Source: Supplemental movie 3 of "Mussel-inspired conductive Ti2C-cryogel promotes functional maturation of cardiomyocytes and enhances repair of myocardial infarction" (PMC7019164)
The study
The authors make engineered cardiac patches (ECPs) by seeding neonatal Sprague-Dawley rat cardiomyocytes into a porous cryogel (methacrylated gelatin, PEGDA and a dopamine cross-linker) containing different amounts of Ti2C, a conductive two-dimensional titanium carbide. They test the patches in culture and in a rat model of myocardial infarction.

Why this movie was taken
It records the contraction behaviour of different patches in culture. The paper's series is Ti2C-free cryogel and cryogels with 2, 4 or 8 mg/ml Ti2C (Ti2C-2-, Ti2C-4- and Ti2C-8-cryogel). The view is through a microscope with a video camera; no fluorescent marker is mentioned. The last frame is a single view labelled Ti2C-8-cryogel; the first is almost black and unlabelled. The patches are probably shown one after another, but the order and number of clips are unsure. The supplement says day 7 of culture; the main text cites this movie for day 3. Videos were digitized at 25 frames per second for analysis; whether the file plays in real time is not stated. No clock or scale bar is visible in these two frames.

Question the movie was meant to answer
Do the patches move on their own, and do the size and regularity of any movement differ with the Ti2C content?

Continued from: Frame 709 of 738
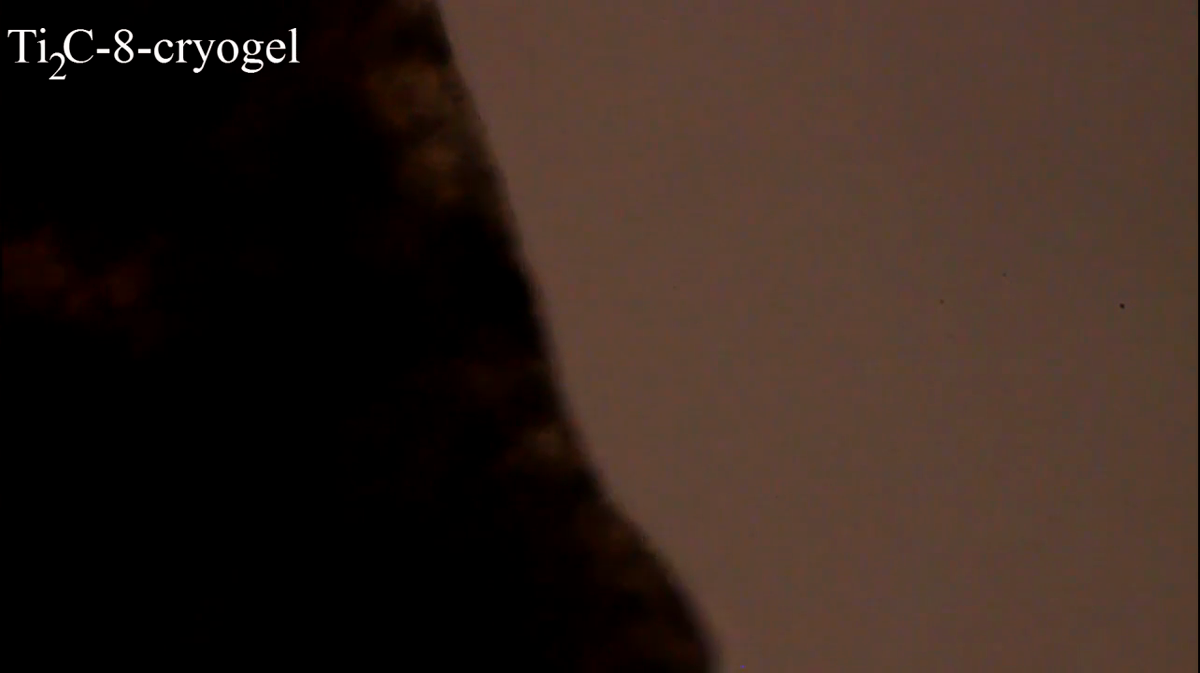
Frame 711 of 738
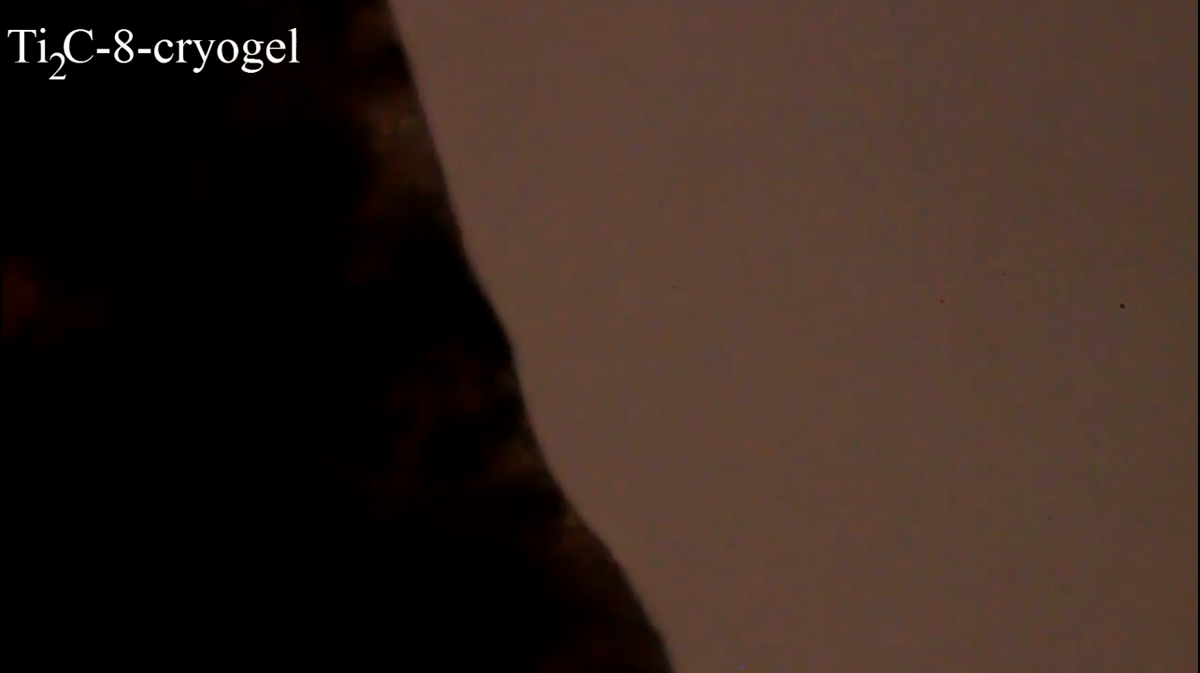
The Ti2C-8 patch is in the fast inward stroke of another beat, as cardiomyocytes shorten together: its whole visible margin retreats between these two frames, within 80 milliseconds if playback is real time. This settles the doubt about frame 709. The smeared edge there was most likely motion blur during shortening rather than relaxation or defocus, and the edge is crisp again at 711, suggesting the pull is slowing near its end.

The upper and lower margin again retreat further than the middle, so the kink around the bulge returns. The faint light area deep in the patch shifts the same way by a similar distance, and those near the edge dim. Such matched movement suggests that much of the shortening lies beyond the visible part and drags this region inward, while the kink shows local deformation as well. Stage motion could add to the shift but would not bend the edge. Recoil from this stroke is not yet visible, and it adds a beat without establishing regularity.

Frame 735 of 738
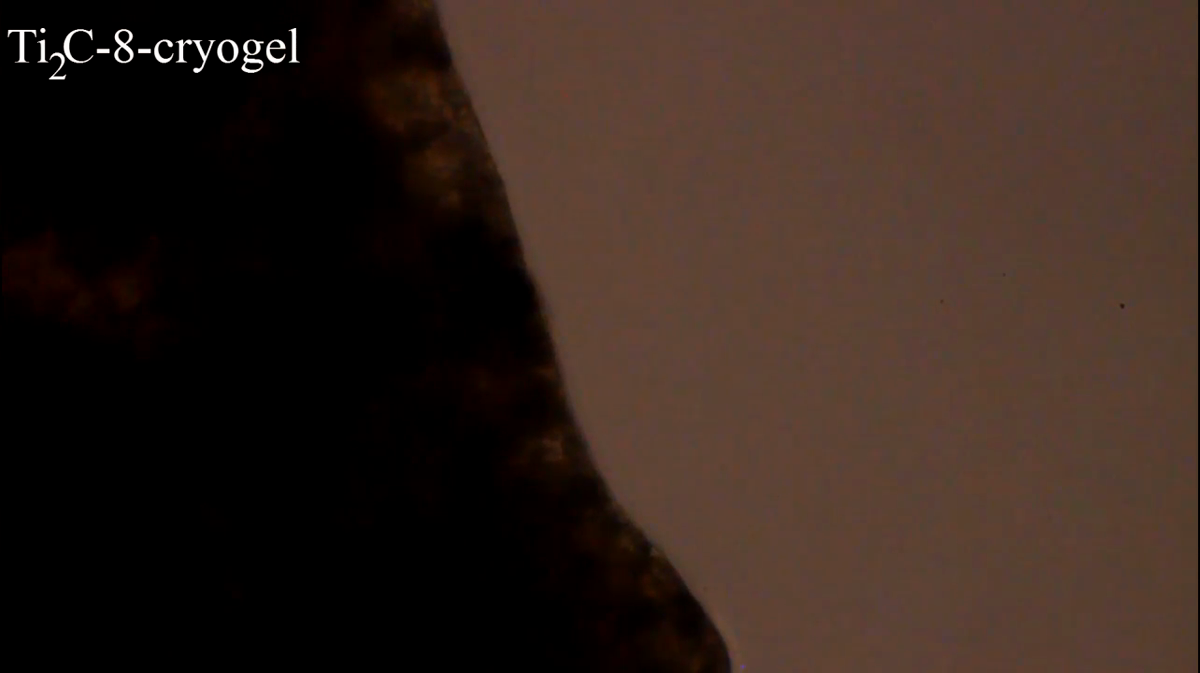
The Ti2C-8 patch relaxes from its latest beat and then rests. Its margin is deepest near frame 713, has barely begun to move out at 715, springs out along its whole visible length by 719, and then only creeps outward through 735. The kink straightens and the light areas reappear as the edge recovers. If playback is real time, recoil takes about 0.2 seconds, against about 0.1 for the pull, as expected when calcium must be cleared and crossbridges released before the elastic gel springs back. The return to shape again argues against lasting contracture.

The retreat of the edge, about 6% of the view width at its largest, is at least as deep as before the long pause, so the rest did not weaken the muscle. By the end the patch has been quiet for at least 0.6 seconds, already as long as some whole intervals earlier in the clip, which fits its uneven rhythm but cannot show when the next beat would come.

Across the series, movement is largest here, smaller but steadiest in Ti2C-4, smaller still in Ti2C-2, and a single local twitch in the control; one patch per dose cannot show why.

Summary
Each patch is engineered heart muscle: cardiomyocytes attached to the pore walls of an elastic gel. In general, calcium release shortens such cells, gap junctions can recruit their neighbours, and the gel recoils as calcium is cleared. The movie shows only the movement; times assume 25 frames per second in real time.

- Ti2C-free control (about 2–7 s): one short stretch of margin twitched and recoiled (67–77), with neighbouring parts converging, then stayed still for about 4 s.
- Ti2C-2 (about 7–14.5 s): the whole visible rim was pulled inward and released nine times (peaks near 192, 213, 233, 251, 269, 299, 320, 343, 364), by about 0.7% of the view width and far less in the opaque interior. Beats came 0.7–0.9 s apart, with one pause of 1.2 s.
- Ti2C-4 (about 14.5–21.5 s): the margin swung out and back every 0.55 s, about 1.8 times per second, with about 2% variation and a stroke of 2.7% of the view width. The fringe moved about half as far, so this is deformation and not a plain stage shift. The last stroke (531–539) went half as far again, for unknown reasons.
- Ti2C-8 (about 21.5–29.5 s): most of the visible body was pulled inward nine times, by 4–6% of the view width. Pulls took about 0.1 s and recoils about 0.2 s, as expected when relaxation waits for calcium clearance. Gaps ranged from 0.57 to 0.95 s, with one of 1.6 s.

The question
The movie answers most of it. Assuming no pacing, all three Ti2C patches move repeatedly on their own; the control shows one local twitch. In these views movement grows with dose: Ti2C-8 about twice Ti2C-4, which is about four times Ti2C-2. Magnification, geometry and the edge chosen could change those ratios, and there is no scale bar.

Regularity does not follow the same order. Ti2C-4 is the steadiest, Ti2C-2 is fairly regular with one pause, and Ti2C-8 is the least regular. A quiet control over four seconds may still beat: rat engineered heart tissue elsewhere paused for 30–40 s between bursts (PMC4160570). One patch per dose, filmed at one edge, cannot separate an effect of Ti2C from cell density, thickness or stiffness, and movement alone does not show electrical coupling. The authors' day-3 calcium movie points the same way: control clusters mostly stay dark or bright, Ti2C-2 clusters flash separately, and signals are shared across more of the field in Ti2C-4 and especially Ti2C-8.

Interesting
1. Strength and regularity come apart. Ti2C-8 pulls hardest but has uneven gaps and a 1.6 s pause (670–710), while Ti2C-4 is nearly clockwork. Calcium signals in the Ti2C-8 patch of the day-3 movie also look uneven. Competing pacemaker groups, or excitation that sometimes fails to spread, could explain it. The timing is well supported, the cause is a guess. Longer recordings of many patches with voltage mapping, spontaneous and paced, would decide.

2. The Ti2C-8 margin kinks around the same bulge in every beat, which retreats about a quarter less than the edge beside it. The bulge may be stiffer or hold fewer active cells. The deformation is well supported; its cause is a guess. Calcium imaging, local stiffness mapping and troponin staining of that spot could separate these.

3. The Ti2C-4 margin moves out and in with nearly equal speed, and the lowest fringe moves only a third as far as the widest part. Contraction hidden in the gel may bend or rock the patch, so edge displacement could misstate shortening, and the active stroke is unknown. Filming from two sides with a fixed reference, before and after blocking myosin, would test it.

